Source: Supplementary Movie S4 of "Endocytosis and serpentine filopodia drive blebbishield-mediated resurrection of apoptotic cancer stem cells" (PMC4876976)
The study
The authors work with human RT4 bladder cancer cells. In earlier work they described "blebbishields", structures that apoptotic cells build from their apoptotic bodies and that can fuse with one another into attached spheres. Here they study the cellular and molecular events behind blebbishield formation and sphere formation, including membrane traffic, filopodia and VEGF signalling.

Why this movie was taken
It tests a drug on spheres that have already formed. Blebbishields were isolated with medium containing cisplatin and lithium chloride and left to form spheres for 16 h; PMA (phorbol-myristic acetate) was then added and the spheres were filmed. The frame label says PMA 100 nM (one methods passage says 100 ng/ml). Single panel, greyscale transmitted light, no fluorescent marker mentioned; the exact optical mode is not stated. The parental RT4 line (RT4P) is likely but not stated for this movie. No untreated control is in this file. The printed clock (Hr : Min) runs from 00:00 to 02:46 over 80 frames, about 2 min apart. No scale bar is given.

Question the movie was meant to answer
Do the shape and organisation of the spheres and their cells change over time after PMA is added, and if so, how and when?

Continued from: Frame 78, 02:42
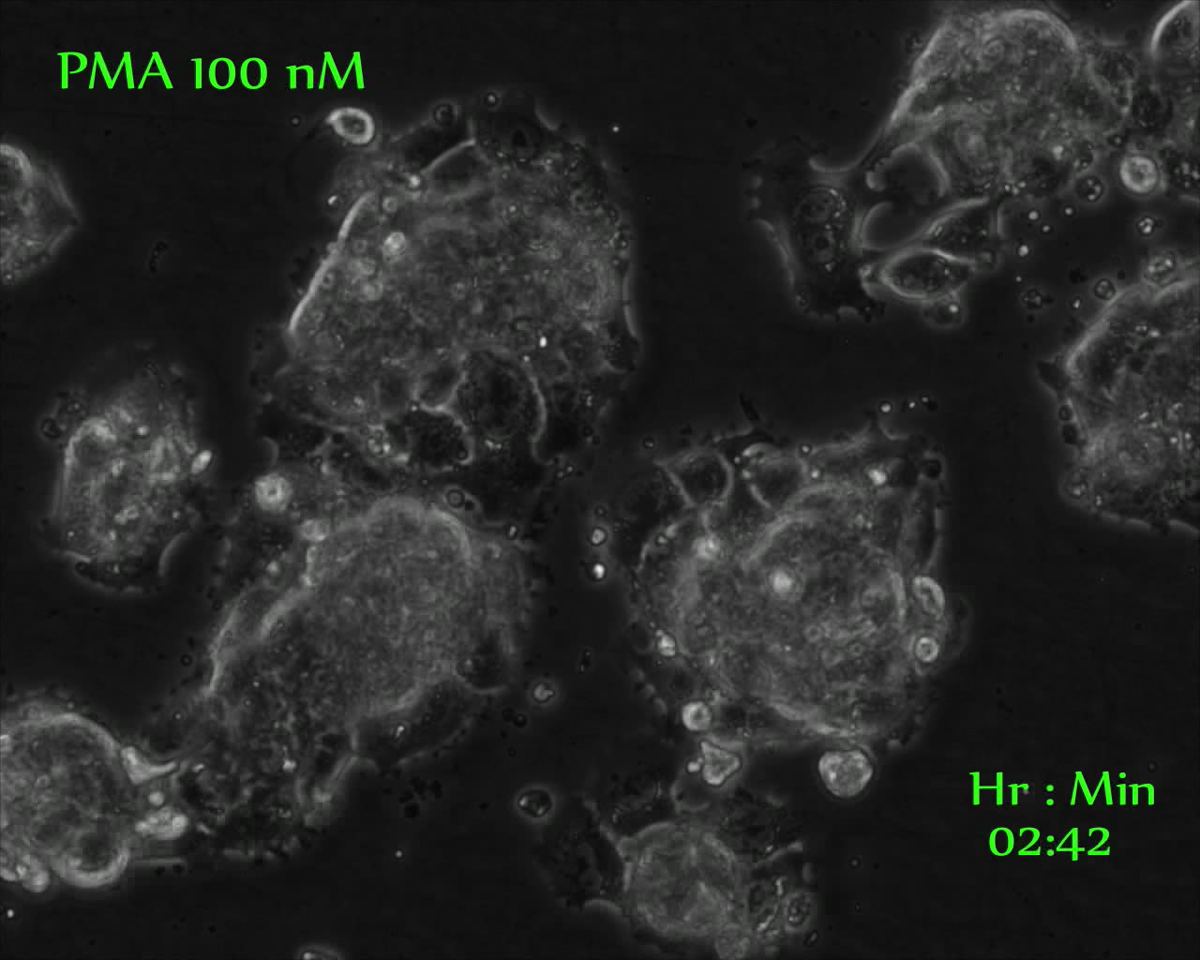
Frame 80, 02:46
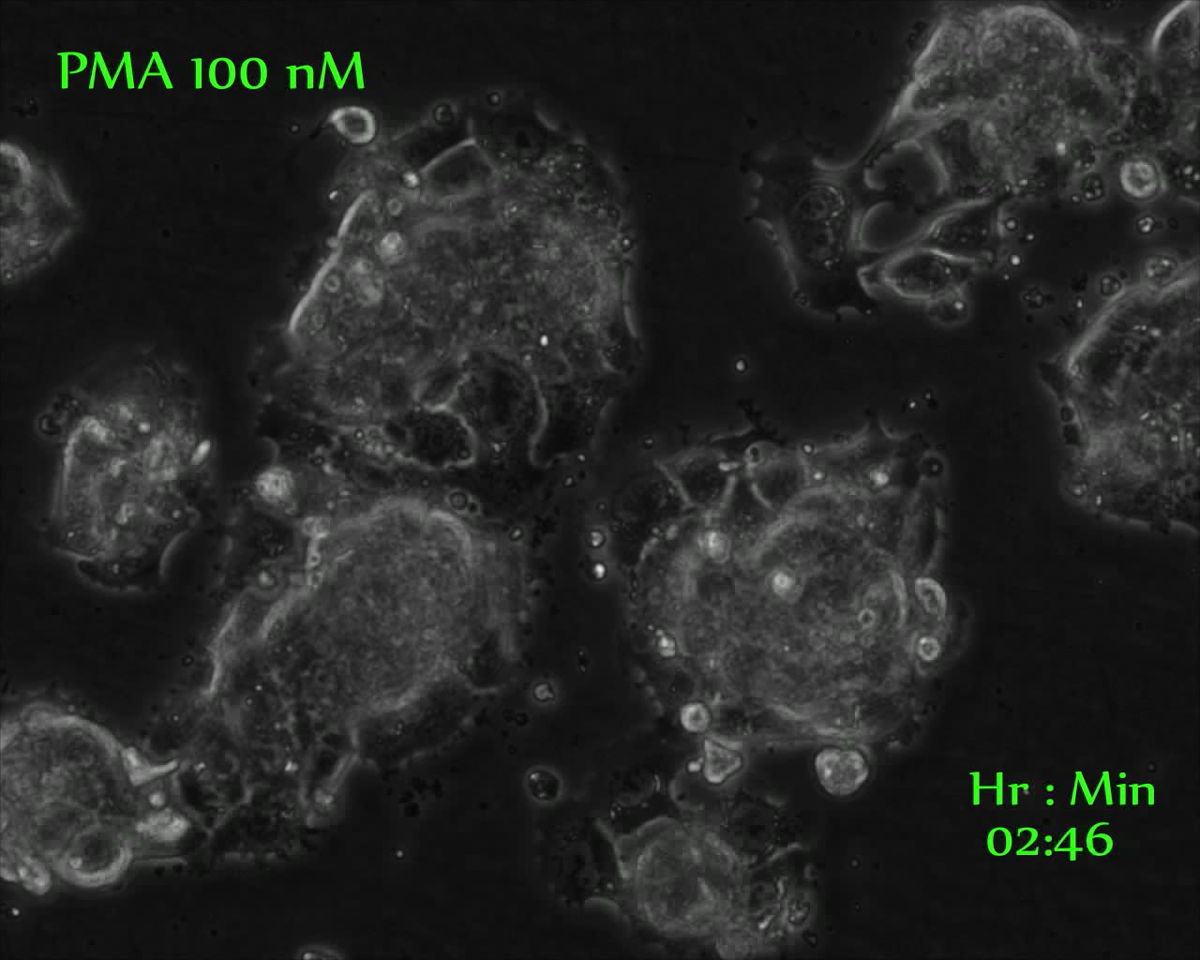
The spheres end the movie as partly flattened mounds of joined cells, with thick cores intact, and change only slightly over these four minutes. The small steps resemble the slow phases of spreading. The granular oval in the outermost flat cell beside the upper-right core stays in place, as a nucleus in a thinned cell would, and the smooth space beside it remains open. At the top of the upper central sphere, a flat cell's border becomes a clearer angular outline. The dark, thin cell on its lower side remains bounded, consistent with retained adhesion.

A small round body near the right central sphere moves away over successive frames, more likely drifting debris than a departing cell.

Overall, the spheres first lose their smooth surface, then visibly flatten from about 00:42, possibly earlier at the level of the dish. PKC-driven actin protrusion with partly preserved junctions fits, but without a matched control, ordinary spreading after attachment remains possible. Rounded RT4P units in the authors' control movie also flatten into joined islands, although they start from a different state.

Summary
RT4 spheres, rebuilt from apoptotic cells, probably hold their shape through a balance of cell-cell adhesion, cortical tension and grip on the dish. PMA activates protein kinase C, which can shift all three. At 00:00 the spheres are compact and mostly smooth, with members hard to distinguish. By 00:21 surface cells bulge and rims become scalloped, and by 00:38 some cells are rounded on narrower contacts, as if cortical tension outweighed adhesion. From about 00:42 blurred aprons and tapered edges appear, and by 01:18 edge cells flatten outward, which fits actin protrusion and new adhesion to the dish. By 01:32 they look like a joined sheet, and at 01:35 thin margins are seen nearly bridging neighbouring spheres. Cells then pass gradually from mounds into aprons until 02:46, while thick cores persist and no cell clearly leaves. Rates cannot be read across three abrupt steps: at 01:35 the focus probably dropped toward the dish, revealing flat cells that were already there; 02:29 looks like an unrecorded gap or disturbance; and 02:42 is mainly a brighter image.

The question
Yes, the spheres and their cells change shape and organisation after PMA is added. Smooth spheres (00:00) become scalloped (00:21), then lobed with visible internal cell borders (00:57), then fringed by flat cells (01:18 to 01:35), and end as partly flattened mounds with broad aprons (02:29, 02:46). The response is uneven: the upper-right sphere shows an apron from about 00:42, but the smallest only from about 02:17. The movie answers whether, how and roughly when shape changes occur, but only partly answers the question as a drug test. There is no matched untreated control, and rounded RT4P units in the authors' control movie also flatten into joined islands, so ordinary spreading after attachment remains possible. Without markers, protein kinase C, junctions and actin are inferred.

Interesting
1. Surface cells bulge before spreading becomes visible. This could mean an early contractile or junction-loosening step; in pancreatic carcinoma cells, protein kinase C rounds cells and dismantles junctions through ROCK-II and myosin II (PMC2685374). I am only moderately sure of the order, because until 01:35 the focus probably lay above the dish and could have hidden early spreading. Imaging E-cadherin and myosin reporters at several focal planes, with protein kinase C or ROCK inhibitors and a vehicle control, would test it.

2. Cells spread together, and sheets from neighbouring spheres appear to meet (01:35 to 02:46). Separate spheres might join through junctions, a route distinct from blebbishield fusion. Adhesion may not be kept everywhere: beside the upper-right core a smooth space appears at 02:25 and persists, perhaps a gap between cells or a vacuole. I am fairly sure of the joined spreading, but unsure of true contact. Differently labelled spheres, E-cadherin staining and a dye-transfer assay would separate adhesion from fusion.

3. An outer flat cell beside the upper-right core contains a granular oval, probably one or two nuclei (01:35 to 02:46), so at least some members may be whole nucleated cells able to spread. They could be reassembled cells or survivors of apoptosis. I am moderately sure of the nucleus and unsure of its origin. Nuclear and caspase reporters followed from blebbishield formation would test this.

